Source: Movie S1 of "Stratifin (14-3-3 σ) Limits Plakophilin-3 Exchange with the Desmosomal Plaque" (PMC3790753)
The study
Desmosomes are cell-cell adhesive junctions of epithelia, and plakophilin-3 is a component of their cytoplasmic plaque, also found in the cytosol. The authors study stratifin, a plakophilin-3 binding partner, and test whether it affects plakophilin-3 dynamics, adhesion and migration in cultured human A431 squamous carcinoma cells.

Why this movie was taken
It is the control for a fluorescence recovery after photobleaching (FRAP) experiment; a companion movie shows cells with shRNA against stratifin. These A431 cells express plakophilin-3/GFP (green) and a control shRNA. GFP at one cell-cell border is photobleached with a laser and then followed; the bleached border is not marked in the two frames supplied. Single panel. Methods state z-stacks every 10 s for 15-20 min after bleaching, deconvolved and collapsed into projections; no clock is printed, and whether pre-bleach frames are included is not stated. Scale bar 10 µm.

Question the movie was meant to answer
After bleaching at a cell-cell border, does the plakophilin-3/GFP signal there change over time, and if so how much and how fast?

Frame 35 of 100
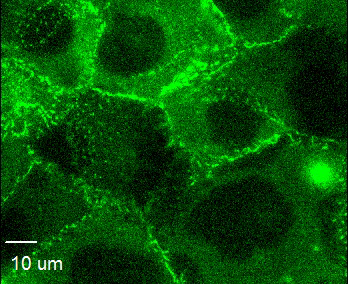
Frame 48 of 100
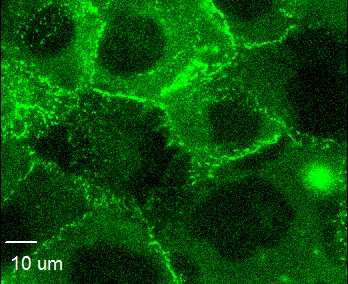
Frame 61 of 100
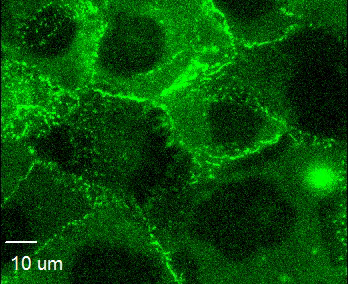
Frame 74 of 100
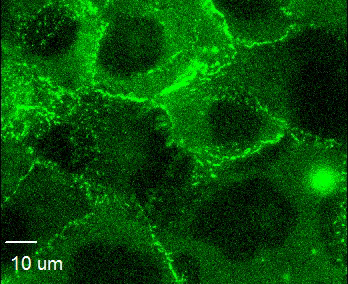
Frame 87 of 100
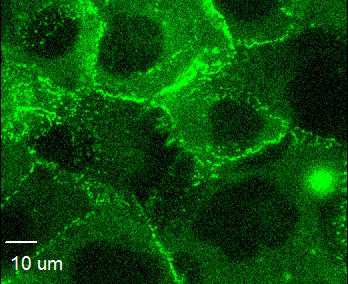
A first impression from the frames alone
Edge retracts behind fixed spike tips, leaving a plakophilin-3-bearing comb across the contact. Seen: the refilled edge is fairly straight around frames 29-35, then becomes a concave arc. Spike tips on the neighbour's side stay nearly in place, so the spikes lengthen into a comb by about frames 77-87 and soften into loops by frames 94-100. Inference: a few strong desmosomes may pin the membrane while the edge between them slides back, producing tethers that still carry exchangeable plakophilin-3. Alternatively, the neighbour may bulge inward, since a dark rounded lobe of it fills the concavity. The movement also changes the signal in any fixed FRAP region without any binding.

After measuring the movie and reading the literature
Cell edge slides off two stationary junction spikes
In one filmed skin-cancer cell, over about a quarter of an hour the bright edge shifted over a micrometre away from its neighbour while two spike-like junction structures on that edge, at least one of them clearly older than the bleaching, stayed behind; why they stayed was not tested.

This rests on one border of one cell, where two of three spikes part from the edge. Nothing like it appears in the one other movie (0 of 1), and no test of cause is possible on these projected, single-colour images.

What is seen: after bleaching, the central cell's left border refills as a nearly straight bright ridge. From about frame 30 the ridge moves away from the dim neighbour, 0.057±0.003 px per frame or 1.45 µm in 80 frames, and bows by about 1 µm. The middle spike's tip holds until about frame 75, then drifts 1-2 px; its bright body moves about 1.2 µm the other way. Spike-to-ridge distance triples and a darker gap opens. The upper spike's peak also moves left; the lower spike hardly changes. Stage drift is under 1 px, and focus is steady after frame 20.

What needs correcting: the longest spike was there before bleaching, so early lengthening is partly returning fluorescence. The edge is not retracting alone: the same cell's far vertex, lower border and nucleus move 2.5-4.4 px the same way, and so do the lower cell's nucleus and the left neighbour's dots. Some of this motion precedes the bleach. By eye, clusters on the cell's lower border travel with it, so the left spikes are the exception.

The favoured reading is that finger-like contacts interdigitated with the neighbour are left behind as the cell shifts. Against it, the neighbour's dots move with the cell, spike bodies move opposite to the ridge, and one spike does little. Two layers sliding over each other at different heights remain a serious rival, and a bleaching effect on this border is not excluded. That the spikes are load-bearing desmosomes is untested.

For FRAP, a narrow fixed line on the edge would fall from 165 to 113 while the tracked ridge holds near 160-170. The paper's region is a large box, and an approximation of it stays at 63-68%, so the published curve is probably little affected.

The text read does not mention the movement; Figure 5C shows the spikes without comment, and Figures 4, 7 and 8 do not show it. The nearest opened paper describes VE-cadherin fingers reaching from a leading endothelial cell into its follower; focal junctions that move toward the stronger puller are related. Desmosome papers show radial bundles and bridges but no sliding edge in the parts read. What is left as new is a single sighting in a desmosomal setting.

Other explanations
1. Two structures at different heights sliding over each other: about 0.3. For: projected stacks; ridge and bodies move oppositely; grey level in the gap stays above the neighbour. Against: the middle spike ran into the ridge before bleaching. Not excluded.
2. Neighbour protrusion pushing the edge in: about 0.12 alone. For: edge bows; left neighbour's dots move right; spike bodies move left. Against: the whole cell and the lower cell move too; the dark lobe was there before bleaching. May act together with the main reading.
3. Refilling of old spikes: explains part of the lengthening in frames 15-35, not the later opposite shifts. <0.05 as full account.
4. Drift or focus: drift at most 0.8 px in x, contrast flat after frame 20. <0.03.
5. Bleach damage: cell motion in this direction precedes the bleach, but the edge itself was flat before it (168.4-168.6 over about 10 frames, partly saturated), and the only border that separates is a bleached one; the S2 bleached border does not. About 0.1.

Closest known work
Nearest opened: PMC13404086 (passages): tubular VE-cadherin junctions extend from leader into follower endothelial cells and are engulfed. Same: fingers directed into the neighbour at the side a cell moves away from. Differs: adherens junctions, endothelium. Left as new: only that plakophilin-3-bearing spikes in A431 are seen left behind by a moving edge, once.
PMC4947187 (passages): focal adherens junctions move toward the stronger puller, with a distinct trailing end. Differs: there the junctions move with the puller; here 2 of 3 spikes do not.
PMC8110786 (passages): tensile asymmetric junctions between leader and follower cells; same differences.
PMC7010626 (passages): HaCaT radial desmosomal keratin bundles and elongated cytoplasmic bridges; no sliding edge in the passages read.
PMC9577410 (part): tension alters desmosomal FRAP; notes that cell shape changes make analysis unreliable; no comb in the parts read.
PMC6159904 (Hayer 2016): not in the open collection, not read.
Searches found nothing closer, judged from titles and openings.

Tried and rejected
Half-maximum edge detection jumped between spikes and ridge; replaced by ridge peaks. Phase correlation on the comb-tip window gave near zero but is probably locked by the window; not used. Gap-minimum search in a check hit its left limit in many rows; only late frames used. Backward 2-D tracking of the upper and middle spikes jumps onto the ridge before about frame 40-46, so only later frames are used; 'middle outer' merged with 'middle body' and is not used. Pre-bleach spike-body peaks not used (10% of box saturated). Bright blob shifts unreliable. Box ROI placed by eye, so its 68% is not compared with the paper's 42%. Lower-border and S2 left-border comparisons are by eye from averages, not tracked; S2 ridge rows are noisy and jump between puncta.

